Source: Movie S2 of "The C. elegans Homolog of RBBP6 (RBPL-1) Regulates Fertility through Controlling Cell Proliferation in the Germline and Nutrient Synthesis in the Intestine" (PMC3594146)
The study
The authors silence rbpl-1 by RNAi in C. elegans and examine fertility, the germline and the intestine. They also make a GFP-tagged RBPL-1 to see where the protein is found in the worm and within cells.

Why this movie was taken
It is part of the description of RBPL-1 during embryogenesis. It is a close-up of one cell from Movie S1, a spinning-disk confocal recording of a living embryo; parts of neighbouring cells are also in view. The worms carry RBPL-1::GFP under the rbpl-1 promoter, crossed with strain OD95. Two things are therefore green: the plasma membranes and RBPL-1 (the green signal away from the membranes, in the nucleus). Red is mCherry on histone H2B, which marks the nuclei and chromosomes. No RNAi treatment is mentioned for this movie. Single panel, 40 frames; no clock or scale bar is visible in the frames supplied, and frame interval, embryo stage and scale are not stated.

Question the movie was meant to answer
In an embryonic cell, where is the RBPL-1 signal, and do its level and location stay the same or change over the cell cycle, compared with histone H2B?

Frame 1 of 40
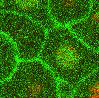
These are tightly packed cells of a living C. elegans embryo, each bounded by GFP-marked plasma membrane and holding one nucleus marked by mCherry-H2B. Embryonic cells cycle quickly: chromatin decondenses in interphase, then condenses and segregates as the nuclear envelope breaks down, which lets soluble nuclear proteins mix with the cytoplasm until the daughter nuclei re-form. RBPL-1's mammalian homolog, RBBP6, is known from other work as a RING-type ubiquitin ligase and a factor in mRNA 3'-end processing, so a nuclear location would make sense. Histone stays on DNA throughout the cycle and so serves as the reference: RBPL-1 could remain with the chromosomes, disperse, or be lost and made again.

The central cell is probably in interphase. Its large, rounded nucleus holds RBPL-1::GFP above the cytoplasmic level, mixed with diffuse, grainy H2B and no distinct condensed chromosomes, though noise could hide early condensation. Neighbours differ: one nucleus is also rich in RBPL-1, whereas others show mainly H2B, very strongly in one cell at the edge of the view. That may reflect different cell-cycle stages, but nuclei partly outside the optical section would also look dim, so a single frame cannot decide.

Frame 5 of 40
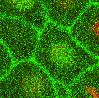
The central cell is still in interphase and keeps RBPL-1 in its nucleus: the RBPL-1::GFP signal stays concentrated there over all five frames, with H2B diffuse and no resolvable chromosomes. Its frame-to-frame flicker is no larger than the noise, so there is no sign yet of RBPL-1 loss or envelope breakdown.

The neighbour below it changes more. Its nucleus goes from a small, H2B-dominated patch to a broader, rounder one in which RBPL-1 has become visible. A young daughter nucleus would do this as chromatin decondenses and nuclear import resumes, but a nucleus moving into the optical section would look similar, and no division was seen here.

By contrast, chromatin at the edge of the view stays compact and strong in H2B, with little RBPL-1. It is probably condensed mitotic chromatin, which would suggest RBPL-1 does not stay on chromosomes as histone does. The cells also shift and their contacts bend while remaining joined.

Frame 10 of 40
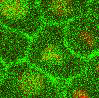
The central cell is probably leaving interphase and starting to condense its chromosomes. Its nucleus is broad and rounded through frame 6; H2B turns patchier over frames 7 and 8, then gathers by frames 9 and 10 into a smaller, stronger, irregular mass, as expected when chromatin compacts for mitosis. A nucleus tilting or drifting out of the optical section could also look smaller, but would not readily explain the stronger H2B.

RBPL-1 is still present: its signal overlaps the compacting H2B and, after a dip in frame 8, stands again about one and a half times above the cytoplasm, though the RBPL-1-rich area has shrunk by frame 10. A clear loss or envelope breakdown cannot yet be called.

The neighbour below keeps a large nucleus containing RBPL-1, so its earlier gain has lasted. The two edge cells with compact chromatin do divide: in the whole-embryo recording from which this close-up is cut, the upper one's metaphase plate separates at frame 6 and the lower one's at frame 7. The compact H2B that appears in the cell to the right at frame 6 is therefore one newly separated daughter set, still without RBPL-1.

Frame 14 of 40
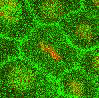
The central cell has entered mitosis and lined up its chromosomes, and RBPL-1 has left them for the cytoplasm. H2B gathers into an irregular band in frame 11, then a narrow, straight bar from frame 12 that persists through frame 14 without splitting: a metaphase plate seen edge-on. Its spindle, unlabelled here, should lie across the bar.

The RBPL-1-rich zone fades as the plate forms. Some remains beside the chromatin in frame 11; by frames 12 to 14 the surroundings match the cytoplasm, with at most weak overlap on the bar. At the same time this cell's cytoplasm brightens, to roughly a tenth above that of surrounding cells, where before it was nearly equal. That favours RBPL-1 dispersing through the cell as the nuclear barrier opens, probably by nuclear pore disassembly as in the zygote [PMC10355831], although some degradation could accompany it.

The daughter nucleus in the cell to the right does the reverse: five frames or so after its chromosomes separated, its compact H2B becomes rounder and fainter as RBPL-1 returns. The neighbour at the upper left condenses its chromosomes in these frames while its nucleus is still rich in RBPL-1, so condensation alone does not expel the protein. The neighbour below keeps its nuclear RBPL-1, so bleaching alone cannot explain the central loss.

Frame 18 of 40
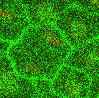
The central cell passes from metaphase into anaphase and gives each future daughter a set of chromosomes, still without RBPL-1 concentrated on them. The H2B plate holds through frame 16, then by frame 17 is two bands separated by almost one plate length, so sister separation takes no more than one frame interval. The upper set bows with its ends toward its pole, probably because spindle forces curl the holocentric chromosomes around the centrosome. By frame 18 the sets lie half as far apart again, near opposite ends of the cell, and no cleavage furrow is clear yet.

RBPL-1 stays at about cytoplasmic level around both sets while the cytoplasm of this cell remains brighter than that of most surrounding cells, so the protein is probably still dispersed and the daughter nuclei have not resumed importing it. H2B looks much weaker in frame 18, but the mCherry signal falls everywhere while membranes stay sharp and neighbouring nuclei keep RBPL-1, so this is a drop in that imaging channel, not histone loss or decondensation.

A neighbour at the upper left also shows an H2B bar in frames 15 to 17 where RBPL-1 had been rich, repeating the pattern. Interphase neighbours retain nuclear RBPL-1.

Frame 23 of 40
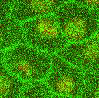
The central cell finishes mitosis and divides in two, and its daughter nuclei begin to regain RBPL-1. The chromosome sets stop moving apart by about frames 20 and 21, at roughly 1.7 plate lengths, still without a clear RBPL-1 concentration. RBPL-1 first rises over both sets in frame 22, five frames after anaphase was first seen. By frame 23 it fills a broader, rounder upper nucleus to nearly the level of an interphase neighbour. The lower set's H2B stays compact and its RBPL-1 is weaker in frame 23, but this set was also the smaller one in the optical section from the start of anaphase, so a true delay cannot be called.

Nuclear envelopes have probably re-formed and resumed import as chromatin loosens. Return of protein that dispersed at metaphase is the simplest source, though new synthesis cannot be excluded.

The cell also divides its cytoplasm: membrane draws inward between the sets from frame 19, a line of membrane lies about midway between them by frame 21, and by frame 23 it appears to cross the whole cell. H2B almost vanishes in frames 19 and 20 and recovers by frame 22 in every cell, with the GFP unaffected; that is a change in the mCherry channel, not histone turnover.

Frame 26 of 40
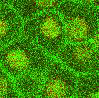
Both daughters of the central cell now have interphase-like nuclei rich in RBPL-1, so the protein has gone through a full cycle: nuclear, dispersed in mitosis, nuclear again. The two sisters match closely. In frame 24 the lower nucleus already holds as much RBPL-1 as the upper, although its H2B is still compact; in frame 25 its H2B loosens to a broad, round nucleus, and through frame 26 RBPL-1 keeps rising in both at about the same pace.

Envelope reassembly, chromatin decondensation and renewed import probably drive this together. As the nuclei fill, the cytoplasm of the daughters drops back to the level of neighbouring cells, which fits recovery of the dispersed protein into the nuclei, without excluding synthesis. The later widening of the lower H2B could be slower decondensation or simply a better optical section.

Interphase neighbours keep steady nuclear RBPL-1, so a general brightening does not explain the gain. A membrane lies between the sisters, about midway between their nuclei, so these are now two separate cells as far as this section shows.

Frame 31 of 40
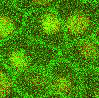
Both daughters have settled into interphase, and RBPL-1 goes on accumulating in their nuclei before levelling off, so its return is lasting rather than a brief pulse. RBPL-1 above the cytoplasm rises by about a third after frame 26, reaching its highest level around frame 28 in the lower nucleus and frame 30 in the upper. H2B stays diffuse, with no condensing chromosomes. The daughters now stand higher above their cytoplasm than the mother did before mitosis, and higher than the steady interphase neighbour. Their nuclei are smaller, which concentrates the protein, and they may sit better in the section; new synthesis may also add to what was reimported.

The interphase neighbour beside the upper daughter keeps its RBPL-1. The nucleus below fades in RBPL-1 and H2B together, with fluctuations but no chromosome bar, which fits drift out of the optical section better than selective RBPL-1 loss. The RBPL-1-rich nucleus at the left edge is a daughter of the neighbour that formed a plate in frames 15 to 17: its compact H2B loosens and RBPL-1 fills it, so a second cell completes the same cycle. Membrane between the central cell's daughters remains traceable, though fainter.

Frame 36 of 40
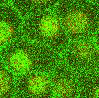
The daughters stay in interphase and keep RBPL-1 in their nuclei at a steady level. The lower nucleus looks small through frame 33, then broadens and is widest at frame 36. Its RBPL-1 concentration hardly changes meanwhile, but its total H2B, which had been falling since about frame 28, bottoms out in frame 33 and recovers slightly as the nucleus widens. Since chromatin content should not vary like this in interphase, the nucleus has probably drifted off-centre in the optical section and back; some swelling by continued import could add to it. The upper daughter's nucleus stays round and rich in RBPL-1, with fluctuations but no trend.

Below the lower daughter, another nucleus goes from a faint patch through frame 34 to a distinct, round, RBPL-1-rich one in frames 35 and 36. H2B becomes clearer there too and no compact chromatin precedes it, so it more likely moved into the optical section than refilled after mitosis. The large nucleus beside the upper daughter has more H2B relative to RBPL-1 than the daughters do, but that balance is steady and no chromosomes condense, so mitotic entry cannot be called.

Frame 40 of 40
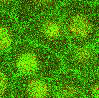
The daughters end the movie still in interphase, with RBPL-1 held in their nuclei, so the localisation regained after mitosis lasts to the final frame. The lower nucleus stays round and rich in RBPL-1 with diffuse H2B and does not enlarge further. The upper nucleus looks smaller; it dims in frame 39, with RBPL-1 still clearly above the cytoplasm, and recovers in frame 40. The mCherry signal drops everywhere in frame 39, which exaggerates the H2B dip. With no condensed chromosomes and H2B shrinking alongside, drift through the optical section explains the smaller upper nucleus better than RBPL-1 release. Several nuclei also shift in broadly the same direction, suggesting movement of the tissue or whole embryo.

Across the cycle, H2B stays on chromatin while RBPL-1 is nuclear in interphase, spreads into the cytoplasm in mitosis and returns as daughter nuclei re-form. Envelope breakdown and renewed import probably drive this, but the movie cannot show whether total RBPL-1 stays constant.

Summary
RBPL-1 behaves as a nuclear protein in interphase that spreads into the cytoplasm each time an embryonic cell divides, whereas histone H2B stays on the DNA. The central cell starts in interphase with RBPL-1 above the cytoplasmic level across its nucleus. Chromatin compacts over frames 7–10 while RBPL-1 still overlaps it. RBPL-1 falls to about the cytoplasmic level as the metaphase plate forms (frames 11–14), while the cytoplasm itself brightens relative to surrounding cells; it stays dispersed through anaphase, first seen in frame 17. The nuclear barrier probably opens, letting RBPL-1 spread through the cell. Membrane draws inward from frame 19 and crosses between the sisters by about frames 21–23. RBPL-1 starts to return to both daughters in frame 22, matches between them from frame 24 and keeps rising to about frames 28–30, probably through renewed import. Both daughters remain in interphase with nuclear RBPL-1 to frame 40, apart from dips best explained by drift. The fading of H2B in frames 18–21 affects the whole mCherry channel and is not biological.

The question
RBPL-1's location changes with the cell cycle, and the movie shows this clearly for one complete division. RBPL-1 is nuclear in interphase (frames 1–6), not concentrated on chromosomes in metaphase and anaphase (frames 12–21), and nuclear again in both daughters (from frame 22, maintained to 40). H2B marks chromatin throughout. Return comes about five frames after anaphase is first seen, so in telophase rather than at the end of metaphase itself. Neighbours that divide at other times repeat the pattern, and those that stay in interphase keep nuclear RBPL-1, which argues against bleaching.

Whether its level changes is answered only partly. The nuclear concentration falls and recovers, and the cytoplasm brightens when the nucleus empties and dims when the daughters refill, which favours dispersal over wholesale destruction. Noise, a single optical section and a membrane marker that is also GFP prevent a whole-cell measurement, so partial degradation and resynthesis remain possible.

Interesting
1. RBPL-1 persists over condensing chromosomes in two cells (the central cell in frames 9–10, its upper-left neighbour up to about frame 14) and disperses around plate formation. Its release may follow envelope permeabilisation rather than condensation itself. Confidence is moderate; faster imaging with a nuclear-pore marker and a soluble nuclear reporter would test it.

2. The delay from chromosome separation to the first RBPL-1 return is about five or six frames in the central cell and in two neighbours that separate at frames 6 and 7. A fixed delay would fit a step such as envelope sealing or pore assembly that must finish before import starts. Confidence is low to moderate, because focus affects the first detection and the frame interval is unknown. Imaging RBPL-1 beside a generic import reporter would show whether it returns with bulk import or later.

3. The daughters' nuclei come to stand higher above their cytoplasm than the mother's did, although each is smaller. Smaller nuclear volume could concentrate recycled protein, or new RBPL-1 could be made as development proceeds. Confidence is low, since the brightest signal is partly saturated and only one section is seen. Photoconvertible RBPL-1, converted before division, with whole-cell volumes would separate old protein from new.

